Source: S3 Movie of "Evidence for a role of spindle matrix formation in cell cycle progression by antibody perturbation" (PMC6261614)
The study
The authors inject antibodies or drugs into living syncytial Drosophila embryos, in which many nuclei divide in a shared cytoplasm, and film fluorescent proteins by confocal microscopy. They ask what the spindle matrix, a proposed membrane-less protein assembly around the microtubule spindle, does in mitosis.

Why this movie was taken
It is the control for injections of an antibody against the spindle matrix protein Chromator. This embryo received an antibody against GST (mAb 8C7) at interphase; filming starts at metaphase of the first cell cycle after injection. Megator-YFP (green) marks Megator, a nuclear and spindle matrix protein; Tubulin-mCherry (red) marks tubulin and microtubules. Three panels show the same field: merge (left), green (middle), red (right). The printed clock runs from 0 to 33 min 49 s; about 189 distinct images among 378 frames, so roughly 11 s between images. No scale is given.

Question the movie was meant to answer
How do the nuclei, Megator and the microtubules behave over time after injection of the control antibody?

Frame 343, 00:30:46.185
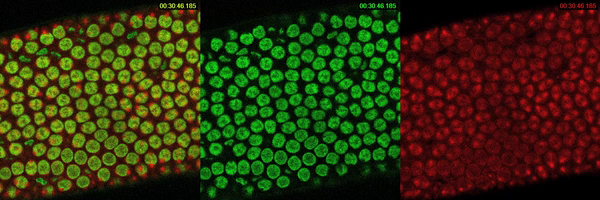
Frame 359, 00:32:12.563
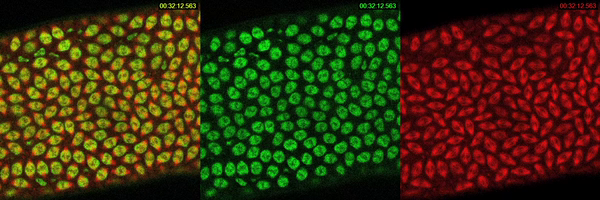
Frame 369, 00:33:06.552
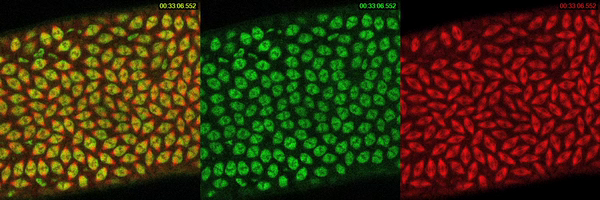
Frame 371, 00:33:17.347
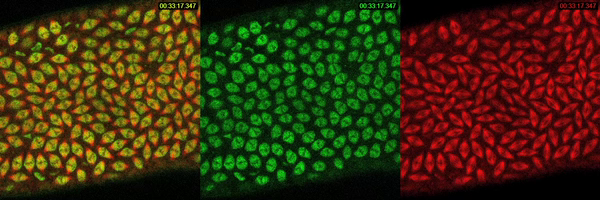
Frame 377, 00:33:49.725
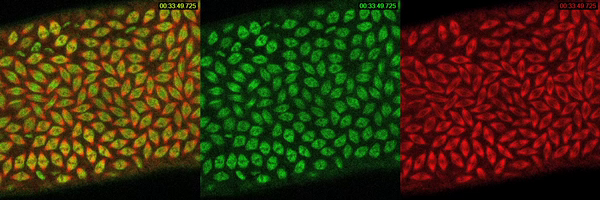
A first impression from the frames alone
Megator-rich slivers admit tubulin but do not enrich it. Normal nuclei raise tubulin above the cytoplasm soon after opening, before bundles are visible, which could mean a matrix holds it. The slivers admit tubulin between about 30:56 and 31:18, stay bright for Megator to 33:49, yet fill only to cytoplasmic level and form no clear spindle. Megator in an apparently open nuclear space therefore seems insufficient for tubulin enrichment. Chromatin, Ran signalling, centrosomes, or an organelle-free volume may be needed. The slivers act as an accidental internal test of the matrix idea, but they are small, possibly deeper, and may be only partly open.

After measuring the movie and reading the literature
Shrunken failing nuclei open late, gain modest tubulin
In one control fly embryo, six of six measurable shrunken remnants of failing nuclei let tubulin in over a minute later than their neighbours, and then rose modestly above the surrounding cytoplasm on average, rather than staying level with it, without a visible two-ended spindle.

The first reader proposed that Megator-rich slivers in the control embryo admit tubulin but never concentrate it, making them an accidental test of the spindle matrix. The slivers and their opening time are real. The missing enrichment is not supported, though the evidence against it is a group result from one embryo.

The slivers begin as sick daughter nuclei. After the second division several daughters are compact, over-bright for Megator, lack a clear rim and exclude tubulin poorly; they then shrink in the focal plane while neighbours swell. This resembles nuclear fallout, the known disposal of defective fly nuclei; depth and centrosome loss are untested. Fig 3 shows the slivers, although its legend says there were no observable defects.

Six slivers had a dark phase. All six opened after every one of about 108 timed normal nuclei, 73-104 s behind the median. They crossed cytoplasmic level around frame 351 and continued upwards: their median against distance-matched cytoplasm was 1.21 at frame 355 and 1.45-1.49 at frames 363-371, while the null stayed near 1. 'Cytoplasmic level' describes the crossing. Megator stayed roughly flat, so green bleed-through cannot explain the rise.

Several results weaken this. Moving the masks to 2150 random places put 9 of 9 slivers above the null median, but only 5 of 9 above its 95th percentile and none above its 99th; two further profiles read 1.05 and 1.13. The group rise is likely real; individual slivers are marginal.

Normal nuclei reach 1.54 within 43 s and plateau near 2.2-2.3, so slivers look weaker. Two of them do not fit well: A reaches 1.93 and J 2.10. Blur also lowers small objects. A correction from pre-opening darkness gives about 1.6-fold, but the same logic failed in normal nuclei (correlation -0.06) and left only two usable dim controls. Its likeness to the published 1.6-fold for free tubulin is a lead, not a result.

The proposed inference therefore fails. The slivers do not cleanly separate Megator from tubulin enrichment: they open late, are small and are defective in many unmeasured ways. The authors attribute tubulin binding hypothetically to Chromator, and organelle exclusion is a published alternative; this movie cannot choose. None of five other movies contains slivers in mitosis.

What would decide it: z-stacks of fallout nuclei with histone, centrosome and ER markers and an inert tracer, with and without colchicine.

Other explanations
1. Slivers admit but do not enrich tubulin, so Megator is insufficient (first reader). For: they look level with cytoplasm at frames 349-351; 4 of 9 stay within null and two other profiles read 1.05-1.13. Against: the level is a crossing, and the six-sliver median rises to 1.45-1.49. Likelihood 0.12.
2. The excess is blur from neighbouring or out-of-plane spindles. For: G, H and B have close neighbours; 0 of 9 pass the null's 99th percentile. Against: distance-matched null stays near 1; slivers averaging 6-7 px away (A, C, D) rise as well. Out-of-plane light is not excluded. Likelihood 0.2.
3. The deficit is wholly blur, depth or late timing, and true enrichment is normal. For: A reaches 1.93 and J 2.10; filling began later; the blur correction is unvalidated. Against: the other five clean slivers stay at 1.33-1.43 on average, below the 1.84-2.14 expected after blur; two usable dim normal profiles read 1.66 and 1.96. Likelihood 0.3.
4. Partial opening. For: late start, slower rise. Against: levels pass cytoplasm. Needs a tracer; not testable. Likelihood 0.3, compatible with the best explanation.
5. Sparse microtubules or tufts make the rise, especially in A and J. Not testable without colchicine. Likelihood 0.45, compatible with the best explanation.

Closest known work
Nearest, PMC4114980 (passages read): reports about 1.6-fold free tubulin in the matrix of colchicine-treated fly embryos, and Chromator binding free tubulin. Same: enrichment without a spindle. Differs: drug, ordinary nuclei.
Nearest for the nuclei, PMC3566930 (passages read): abnormal nuclei fall out in mof embryos, centrosomes detach or inactivate, spindles anastral. Differs: mutant, fixed, no tubulin entry timing.
PMC11222656 (passages read): tubulin concentrates in the C. elegans nuclear volume; organelle exclusion is enough to explain it; it summarises Yao 2012, Hayashi 2012, Schweizer 2015 and Metivier 2021, which I did not open. Differs: no abnormal nuclei.
PMC13197460 (passages read): live loss of cortical nuclei after failed divisions in heat. Differs: no Megator or tubulin entry.
PMC10153138 (abstract only): furrow defects and fallout.
Left as new: only the timing and level of tubulin entry in fallout nuclei.

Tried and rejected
Simple threshold outlines merged B, G and H with neighbours; only A, C, I (1.33, 1.16, 1.27) are usable. D, E, J had no clear dark phase, and F was lost late. The blur control in grazing normal nuclei failed: most came into focus, pre-late correlation was -0.06, and of three dim profiles one was already 1.93 before opening. The link to the published 1.6-fold value is therefore kept only as a lead. S4, S9, S11, S15 and S17 gave no matching object.

